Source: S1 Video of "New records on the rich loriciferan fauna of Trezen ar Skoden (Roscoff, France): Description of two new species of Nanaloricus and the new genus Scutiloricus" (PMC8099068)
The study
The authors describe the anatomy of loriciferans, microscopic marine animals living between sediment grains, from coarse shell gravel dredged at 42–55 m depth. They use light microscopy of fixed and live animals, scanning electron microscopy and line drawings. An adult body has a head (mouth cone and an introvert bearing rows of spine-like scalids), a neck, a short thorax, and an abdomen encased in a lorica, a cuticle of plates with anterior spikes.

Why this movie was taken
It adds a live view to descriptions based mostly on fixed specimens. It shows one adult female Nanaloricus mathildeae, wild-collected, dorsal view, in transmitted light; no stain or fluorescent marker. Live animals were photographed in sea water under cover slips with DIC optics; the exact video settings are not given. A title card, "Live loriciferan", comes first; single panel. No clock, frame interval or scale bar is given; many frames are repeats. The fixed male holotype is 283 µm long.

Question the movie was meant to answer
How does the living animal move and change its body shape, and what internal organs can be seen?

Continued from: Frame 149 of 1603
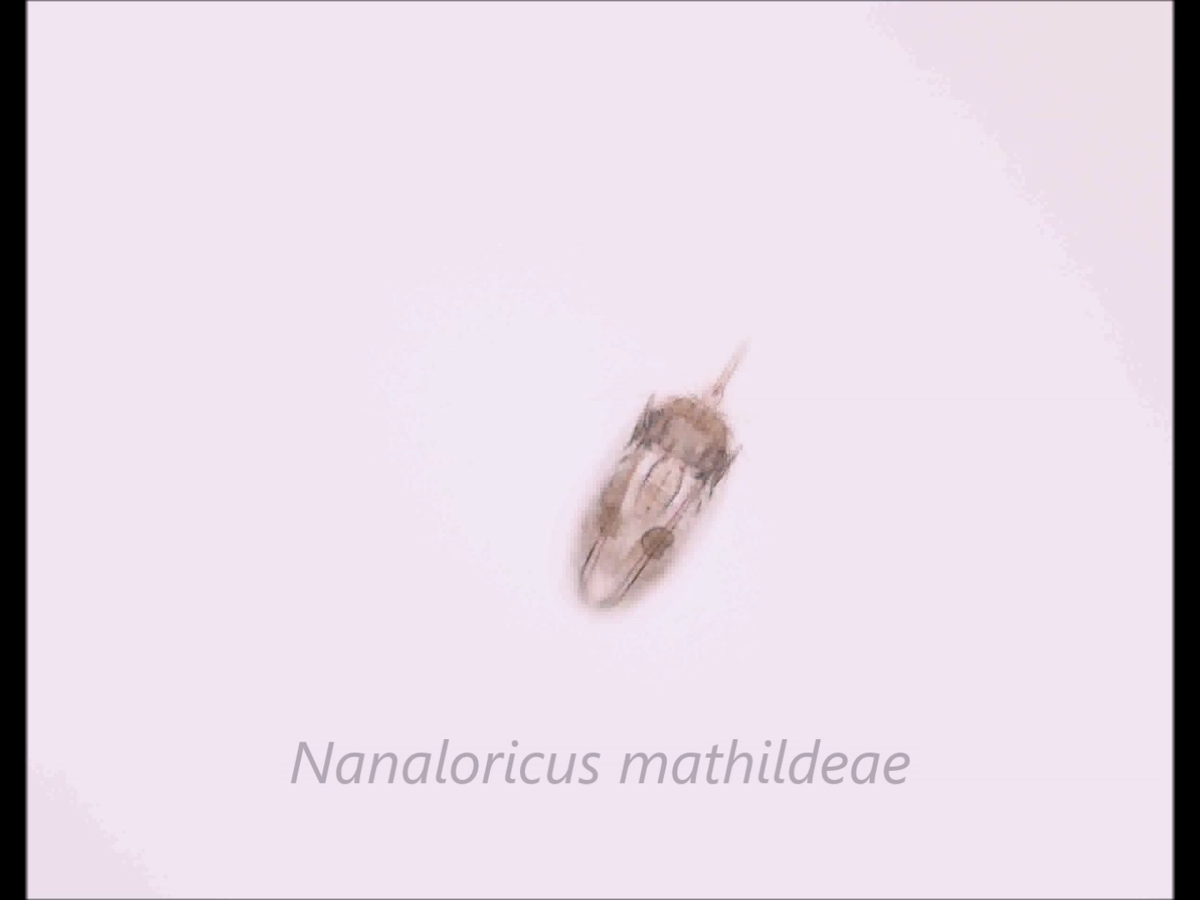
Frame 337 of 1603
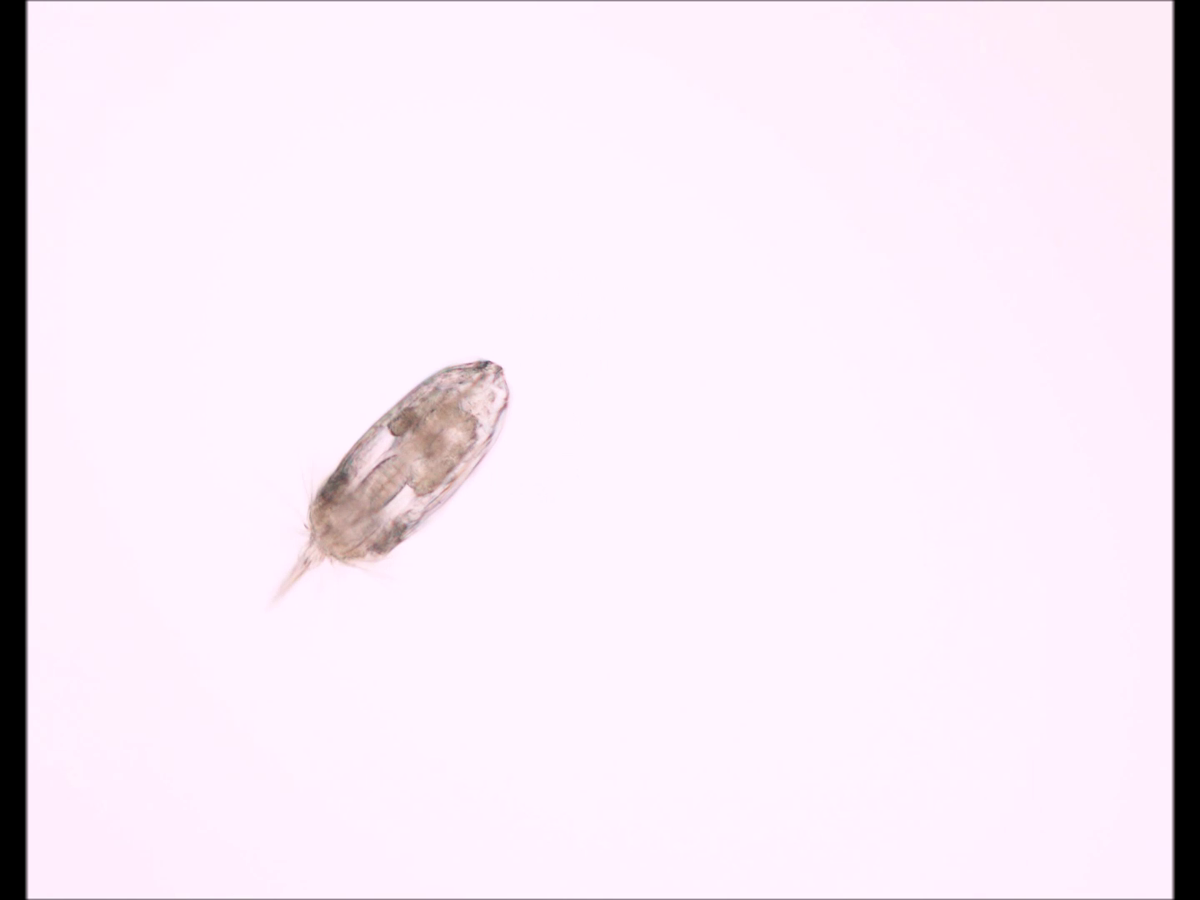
The female runs through four head cycles and turns to face nearly the opposite way, by almost 170°. Each time the introvert folds into a pointed scalid bundle between the lorica spikes and she lies farther back, by a third to three quarters of a lorica length; then the head bulges out with the mouth cone extended and she moves forward again. Most of the turning falls in these evertions, in steps of about 15°, 25°, 75° and 45° toward the same side, with only slow turning between them. In other nanaloricids, retraction and extension of the head accompany short backward movements and forward jumps, with the front scalids as propulsive structures (PMC3637080), and this pattern fits. A slow backward slide between cycles, with heading and posture unchanged, is probably stage motion or drift. Fine, hair-like scalids splay around the cone's base while the head is out.

She also rolls about her long axis: the paired round bodies first move off symmetry, and now one lies beside a large, lobed granular mass. That mass could be midgut or an ovary with yolky oocytes, so my claim that the round pair favours ovaries is weaker. The midline organ is elongated, faintly cross-banded and aligned with the cone, which supports a pharyngeal bulb; no pumping can be resolved.

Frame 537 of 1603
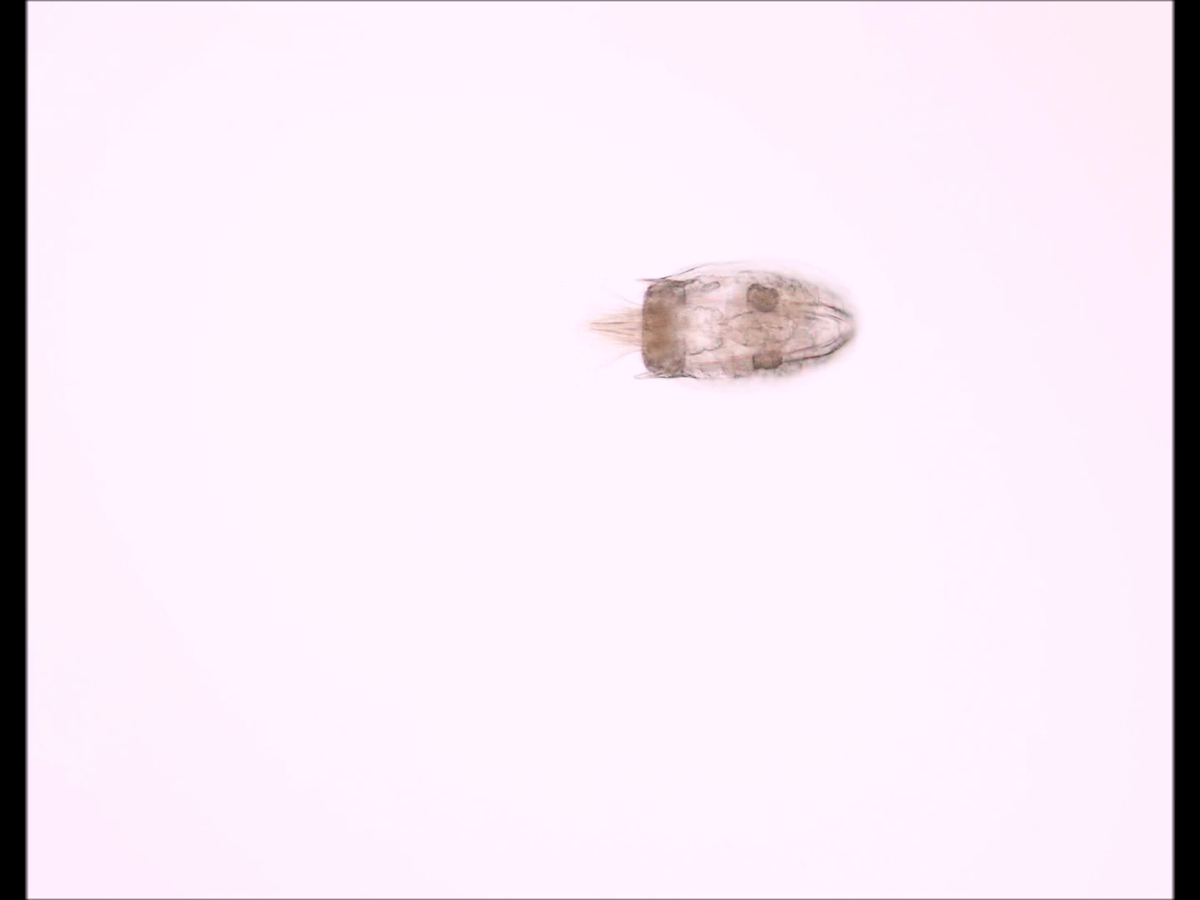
The female runs through four full head cycles and begins a fifth. Each time her introvert folds into a pointed bundle of scalids and she lies about half a lorica length or less to the rear; it then everts with the mouth cone out and scalids splayed around it, and she advances by between a third of a lorica length and a full one. She ends withdrawn, scalids converging ahead of a blunt front between the lorica spikes. Retractor muscles probably gather the scalids forward, and eversion swings them back, which could push her forward like an oar stroke, although the stroke itself falls between views. The repetition strongly ties the head cycle to locomotion. One long backward slide with the head out and posture unchanged is different and is probably the stage being recentred.

She first keeps turning the same way as before, then reverses by about 20°, again mostly in steps at eversion. She also rolls back, so the round bodies again flank the midline. While she is everted, the elongated, banded organ lies ahead of them; after retraction, a similar oval lies between them, with crumpled outlines in front. The round bodies barely shift within the lorica, so a pharyngeal bulb drawn backward by the retracting head fits better than focus alone. The granular mass now lies centrally, between and behind the pair, favouring midgut, but ovary remains possible.

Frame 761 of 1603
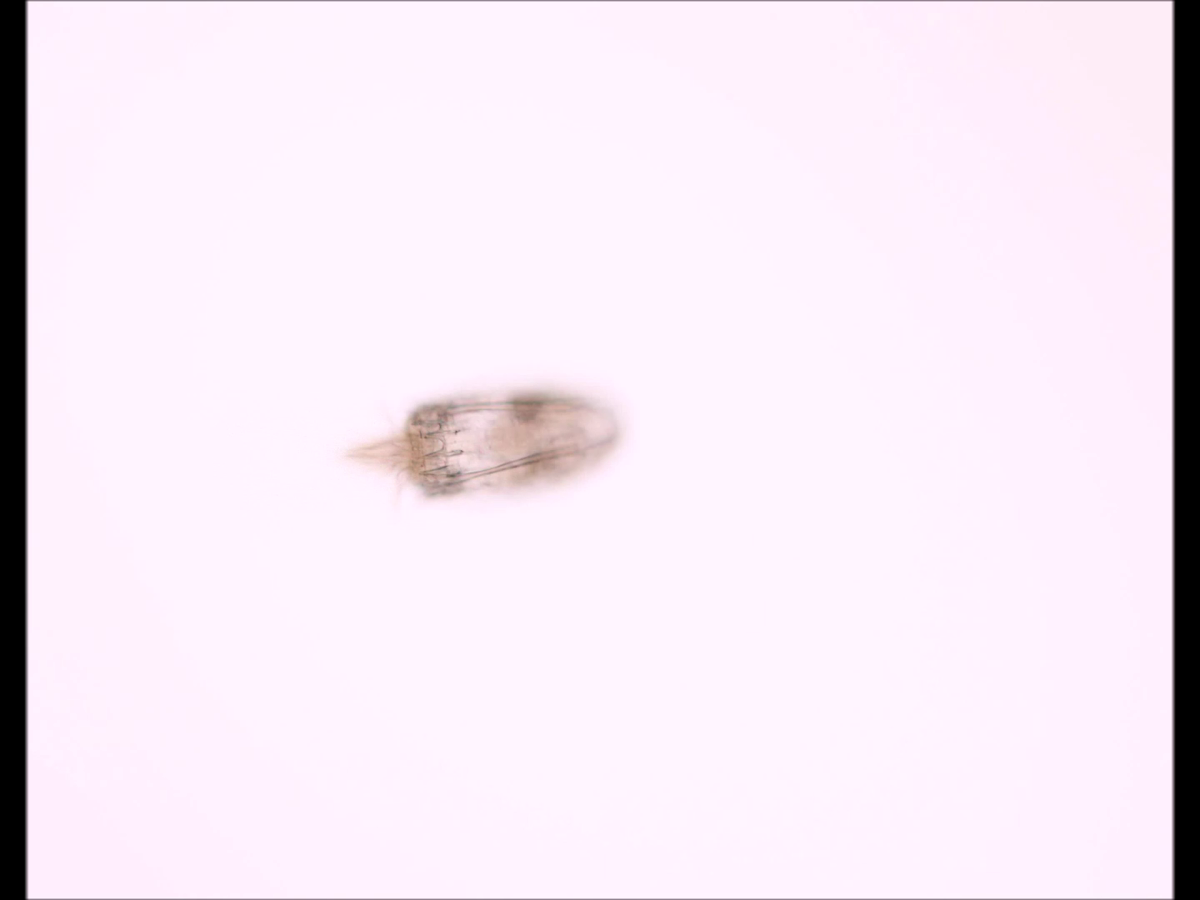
The female everts her head, runs through three more complete head cycles and finally withdraws it again. In each retraction the scalids bundle into a broad-based tuft and the lorica moves about half its length back; in each eversion the mouth cone comes out, fine scalids splay around its base and she advances by nearly a full lorica length or more. The last retraction, with the lorica again half its length back, repeats the pattern. She therefore makes net headway of about half a lorica length per cycle, and retractor pull followed by scalid push is the likeliest engine.

Her heading changes mostly at eversion: about 30° one way over the first two, then about 35° back in one step. Between two cycles she is also carried tail-first with the head out, and her body swings about 20° and back while this happens. That is probably a stage shift dragging the water, so small swings during such shifts should not be read as steering.

Midway, a large granular mass fills much of the rear lorica; midgut or ovary remains possible. Later, the plate ridges and a row of short bars behind the front rim come into focus, the bars perhaps neck plates or scalid bases. The organs' fading therefore probably reflects roll and focal depth, not changed contents.

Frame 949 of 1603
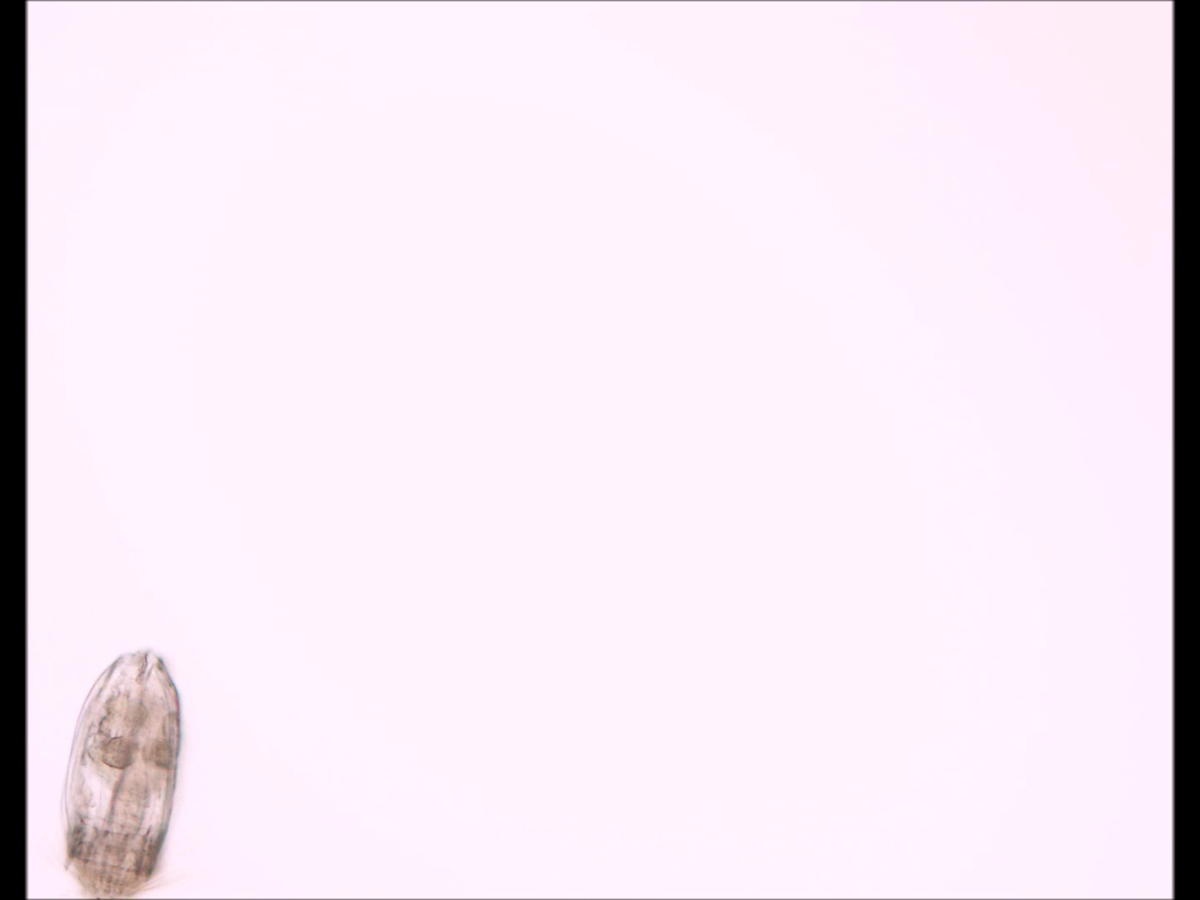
The female jumps forward four times and steers through nearly a right angle. The scalid bundle first opens and she advances about a lorica length; three more head cycles follow, each with a retraction half a lorica length back and an eversion about a full lorica length forward, for a net gain near half a lorica length each time. Each of these three cycles turns her 15-20° toward the same side, and she turns more slowly in between. The displacement follows her own changing heading and arrives in steps tied to head movement, so active locomotion is now well supported. In other nanaloricids the front scalids are taken to be propulsive during such jumps (PMC3637080); here the stroke itself falls between views, and her front end is often cut off by the edge of view.

She also rolls: a lorica ridge that crossed one round body later runs between the pair. Both bodies keep roughly the same distance from the rear tip, which suggests organs held in place inside the rigid lorica. While the head is out, an outlined oval lies ahead of them, probably the pharyngeal bulb, but no pumping shows.

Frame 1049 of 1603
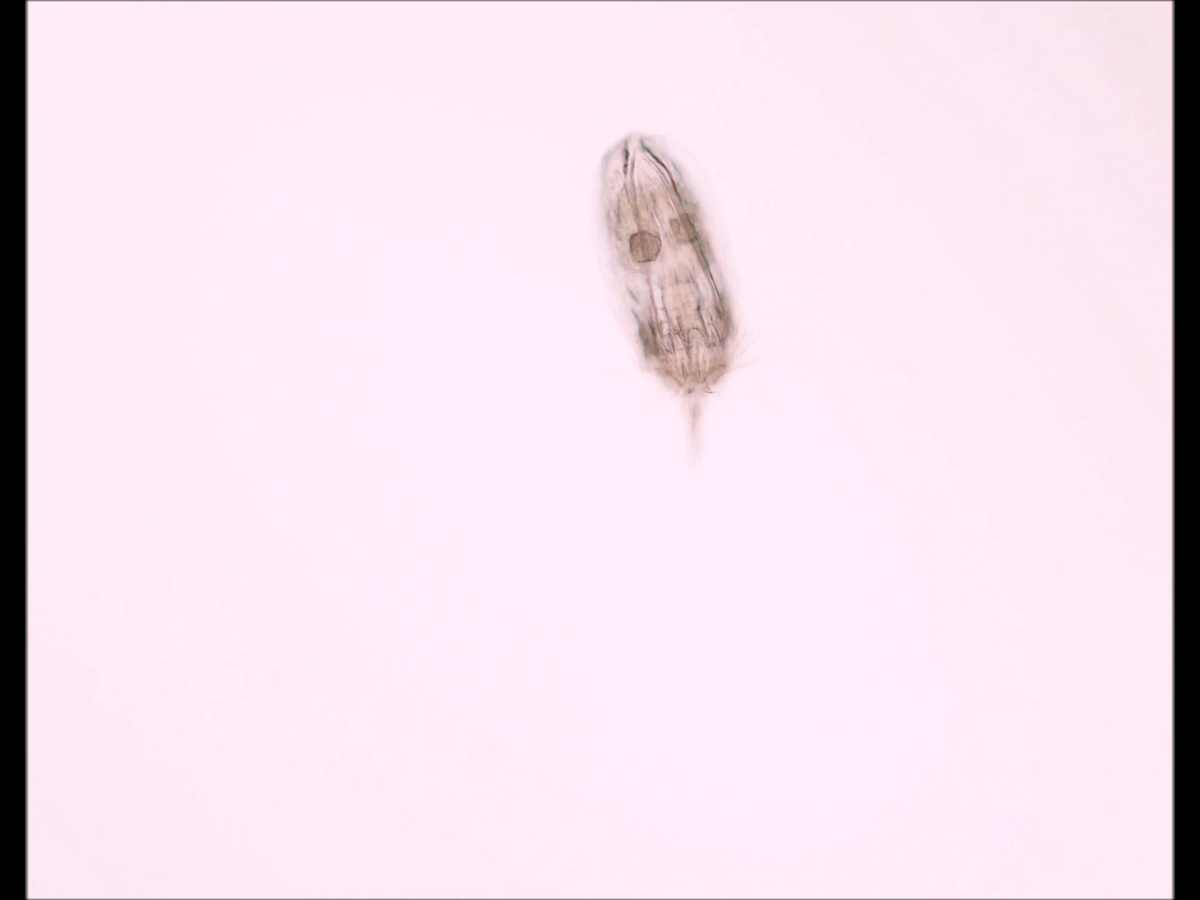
The female completes two head cycles. With her head out she is first shifted sideways by about two and a half lorica lengths and then rearward by as much, without any retraction; her scalids are unlikely to push her broadside, so the stage was probably recentred. She swings about 20° and back during this shift, probably as moving water drags her. Then the introvert folds into a pointed scalid bundle as she moves toward the rear, and it everts with the cone extended and fine scalids splayed around its base. She holds this posture through a brief darkening of the picture and returns at almost the same position and heading.

A second retraction follows, with the scalids bundled again and the lorica farther back, and she everts once more, advancing by over half a lorica length. Displacement alone is therefore weak evidence for locomotion; steps locked to the head cycle carry more weight.

The current view comes directly after this eversion. A pale, boxy midline structure, probably the pharyngeal bulb, lies behind the scalloped front rim and ahead of the round bodies, its expected place with the head out. One round body is crisp and the other faint, consistent with different depths.

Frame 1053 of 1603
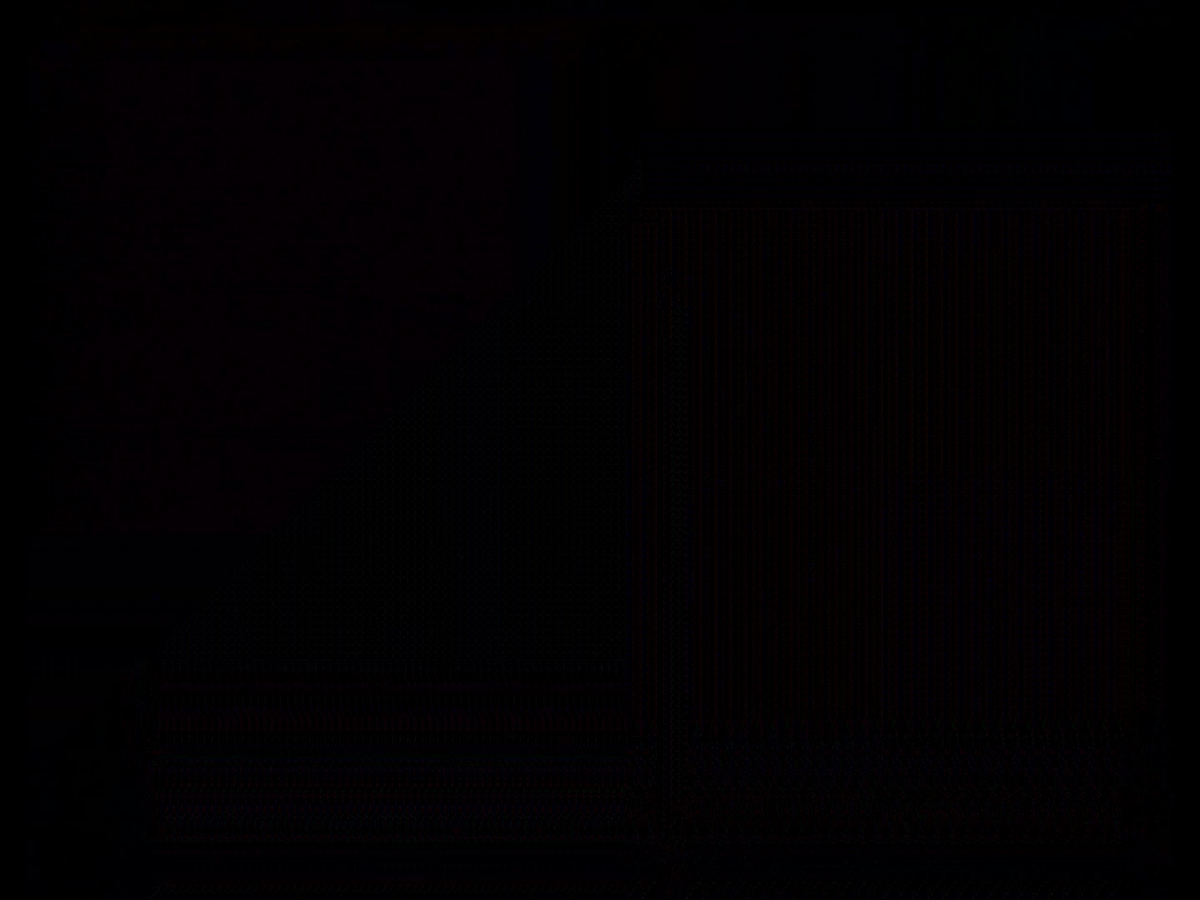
The female keeps her head everted in the last view before the picture goes black: the mouth cone stays extended, and she keeps nearly the same position, heading and length. Relaxed retractors or sustained fluid pressure probably still hold the introvert out, though neither can be seen.

Dimmer, more contrasty light now shows fine, hair-like scalids fanning outward on both sides of the cone's base, some angled forward. They were only faint before, so they may not have moved. A longitudinal lorica ridge now runs beside the remaining clear round body, while its partner has faded and the boxy midline structure shows as elongated folds. A change of focus, perhaps with a slight roll, explains this better than any change in the organs.

The current frame is black and carries no image of the animal, so it says nothing about whether she has since withdrawn her head or moved.

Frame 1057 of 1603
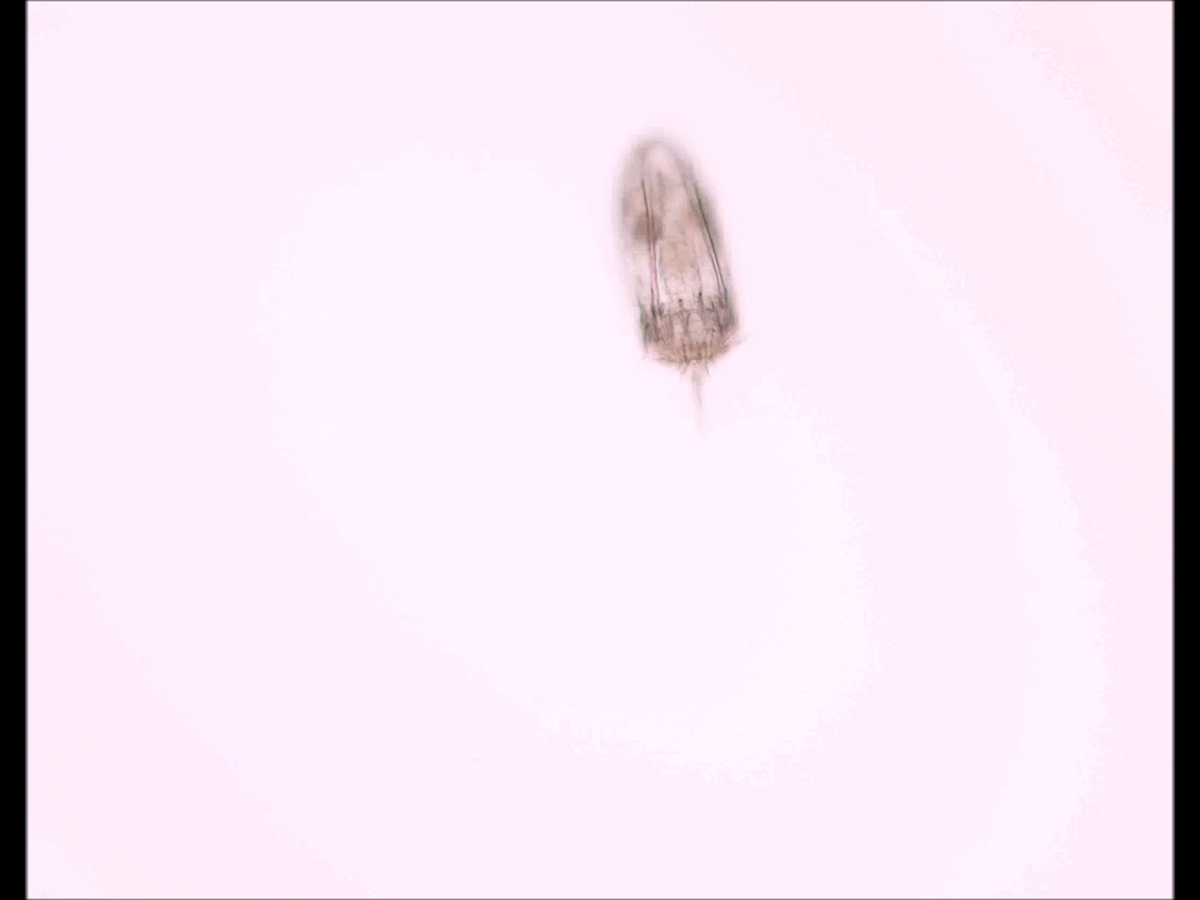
The female has her head everted when the picture returns. The mouth cone projects as a slender, tapering process from a low introvert dome, and short, fine scalids fringe the dome. Her position and heading are almost the same as before the black gap, within a tenth of a lorica length and a few degrees. She therefore probably kept her head out, since most of her head cycles have moved or turned her, although a quick cycle that returned her to the same place cannot be excluded.

Focus now lies mainly on the cuticle. Two long ridges run sharply down the lorica and lean toward each other at the rear, and a row of short upright bars stands at its front, where neck plates or scalid bases would be expected. The bars lie behind an everted introvert, which fits either. The rounded rear is blurred, so she is probably tilted.

Only one dark lateral body remains distinct, with a pale granular midline between the ridges. Its partner is probably out of focus rather than lost, and the identity of both stays open.

